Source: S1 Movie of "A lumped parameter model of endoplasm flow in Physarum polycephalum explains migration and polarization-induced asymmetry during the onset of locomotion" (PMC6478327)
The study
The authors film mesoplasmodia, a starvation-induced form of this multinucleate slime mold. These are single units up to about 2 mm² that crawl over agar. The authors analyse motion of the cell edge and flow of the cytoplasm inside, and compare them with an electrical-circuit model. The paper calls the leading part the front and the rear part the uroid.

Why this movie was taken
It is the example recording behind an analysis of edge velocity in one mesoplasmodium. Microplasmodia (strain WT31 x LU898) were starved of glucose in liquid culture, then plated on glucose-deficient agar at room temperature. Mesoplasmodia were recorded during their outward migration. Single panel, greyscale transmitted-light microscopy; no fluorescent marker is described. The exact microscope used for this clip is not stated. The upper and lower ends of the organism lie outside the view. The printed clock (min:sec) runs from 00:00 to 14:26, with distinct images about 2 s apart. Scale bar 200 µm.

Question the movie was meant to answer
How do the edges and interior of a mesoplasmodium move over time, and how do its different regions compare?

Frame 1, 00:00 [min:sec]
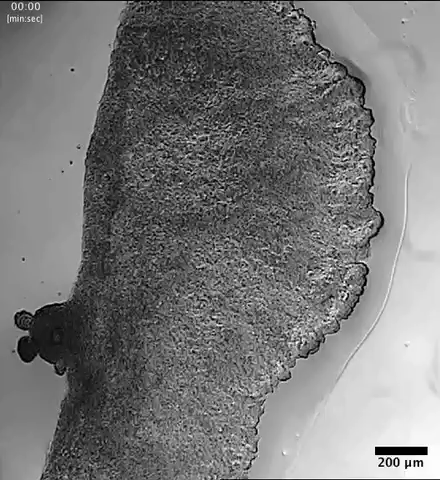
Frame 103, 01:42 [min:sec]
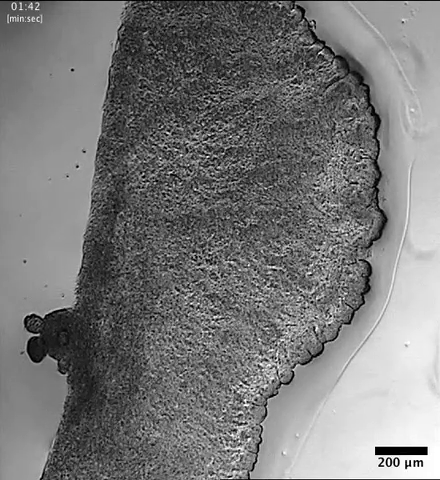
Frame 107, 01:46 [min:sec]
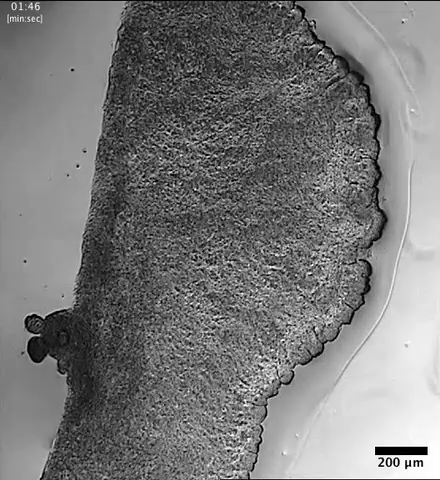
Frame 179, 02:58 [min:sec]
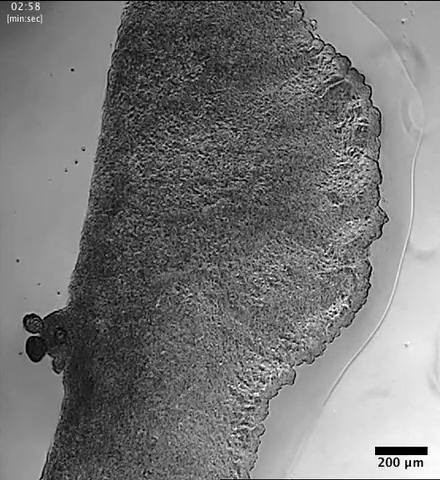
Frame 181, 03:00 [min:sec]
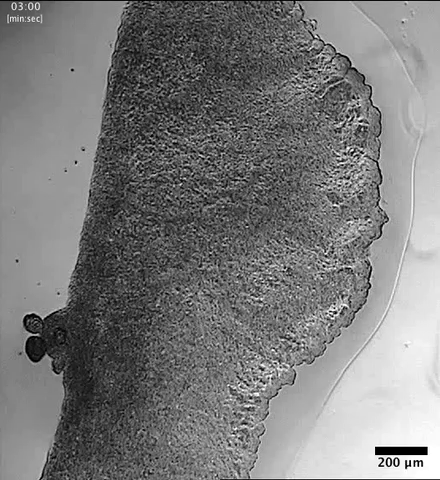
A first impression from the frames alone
One continuous cell runs a slow rhythm at its front and a fast one at its rear. Front rims are thinnest near 00:40, 03:13, 05:46, 08:19, 10:48 and 13:17, a mean period of about 151 s. The rear margin above the mass swings about every 70 s, and its upper end mostly follows the slow rhythm. Shared cytoplasm would be expected to entrain both ends to one period. Either the soft front damps fast pressure pulses, as a low-pass filter would, or the rear cortex has its own oscillator. The background's circuit model suggests the authors may have had such filtering in mind, so this may be the paper's own result.

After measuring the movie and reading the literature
Slime mould rear pulses twice as often
In one crawling slime mould cell the rear edge swings about every 70 seconds while the front advances in surges about every 151 seconds, which the source paper already reports for this same animal.

First, what could not be tested: there is one animal and one movie, both ends of the cell are out of view, and front and rear were never separated. The cause of the difference is therefore open.

The observation itself is real. Edge velocity peaks at 60-90 s at 19 of 19 rear rows above the attached mass and 8 of 8 below it, and at 120-180 s at 26 of 29 front positions; neighbouring positions are not independent. The front surges every 151 s and the rear swings about every 70 s. Static background and edge thresholds rule out drift and focus. One detail of the reader's note fails: in velocity the upper rear is also fast, in 6 of 7 rows, though its position trace looks slower. My rim-darkness measure did not reproduce the stated rim times.

It is also the paper's own result. The text gives 1.20 and 2.40 min and cites this movie; Fig 7B plots spectra of this very animal; the abstract proposes low-pass filtering. Novelty is nil and interest low.

Small extras remain, each in this single animal. The rear fits 69-70 s better than the front's 75.6 s overtone, and 2:1 locking is 0.17-0.31 where a control gives 0.92. The front has no 69.5 s signal clearly above noise, so the reader's surviving fast trace was not found. The slow rhythm is shared by front and rear (locking 0.66-0.90), which speaks against a wholly independent front, although an earlier test at mid rear was no better than surrogates.

The fast rhythm runs as a lateral wave, in opposite directions above and below the mass in 3 of 3 overlapping windows. Over the visible rear its pushes largely cancel (coherence 0.19 against 0.92 for the slow rhythm), yet the lower rear alone is coherent at 0.87. Fig 15 shows slow vein flow already near the uroid, which fits loss close to the rear, while Fig 6 is described as showing a change along veins. Interior motion in my measurement loses the slow rhythm too, 6-fold against 22-fold for the fast one, so the decay is only partly selective.

The published circuit, with a 0.033 Hz cut-off and a nearly flat response at both frequencies, would pass the rear rhythm as parameterised. That leaves room for spatial cancellation, stronger damping, or a local rear oscillator. Imaging the whole outline and cutting front from rear would decide.

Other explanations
(1) Temporal RC low-pass filtering along veins (the paper's model). FOR: fast missing in front, slow shared, flow lags toward the front. AGAINST: the cascade's cut-off is 0.033 Hz, and its Bode plot is nearly flat between 0.0066 and 0.0143 Hz by eye, so as parameterised it would pass this rear rhythm. Other parameters could filter more. About 35% as main cause. (2) Separate front and rear oscillators. FOR: fast period not 2:1 locked to the front (control 0.92, rear 0.17-0.31); bandpassed slow component at mid rear is weak around 450-700 s while front surges go on. AGAINST: slow rhythm is shared with lower rear and upper end (PLV 0.88, 0.90), so a wholly independent front is unlikely; no surrogate test was run on those two values. About 15%; a separate fast oscillator in the rear cortex is compatible with the best explanation. (3) Rear is the exact second harmonic of the front. AGAINST: checks. But the fast interval drifts 60-84 s and there are only about 5.7 slow cycles. Under 10%. (4) Drift or focus: excluded, under 2%.

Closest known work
PMC6478327 (opened): nearest; same animal, same periods, same front/rear split, and lateral uroid waves in another animal. Left as new: only the non-2:1 relation, the opposite-running fast waves either side of the mass, and their partial cancellation, in 1 animal. PMC8782570 (opened, passages): Physarum networks show many spatial contraction modes around a 100 s period; no front/rear period split in the passages read. PMC6688797 (opened, passages): microplasmodium model whose boundaries share one period. PMC4057197 (not opened, search result only): contraction patterns in droplets.

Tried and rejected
Stage, focus and threshold artefacts: rejected. Exact second harmonic: poor fit, no locking against a working control. First front edge detector jumped to the meniscus; replaced by a minimum-cost path on normal kymographs. Rim darkness failed to give a clean period. My earlier statements that the upper end is mainly slow and that the slow rhythm is not phase-locked were withdrawn after a check. Block optical flow tracks visible texture, not vein flow, so interior values are only a guide. One guessed PMC id opened an unrelated paper; the cited study of Physarum fragments was not found.

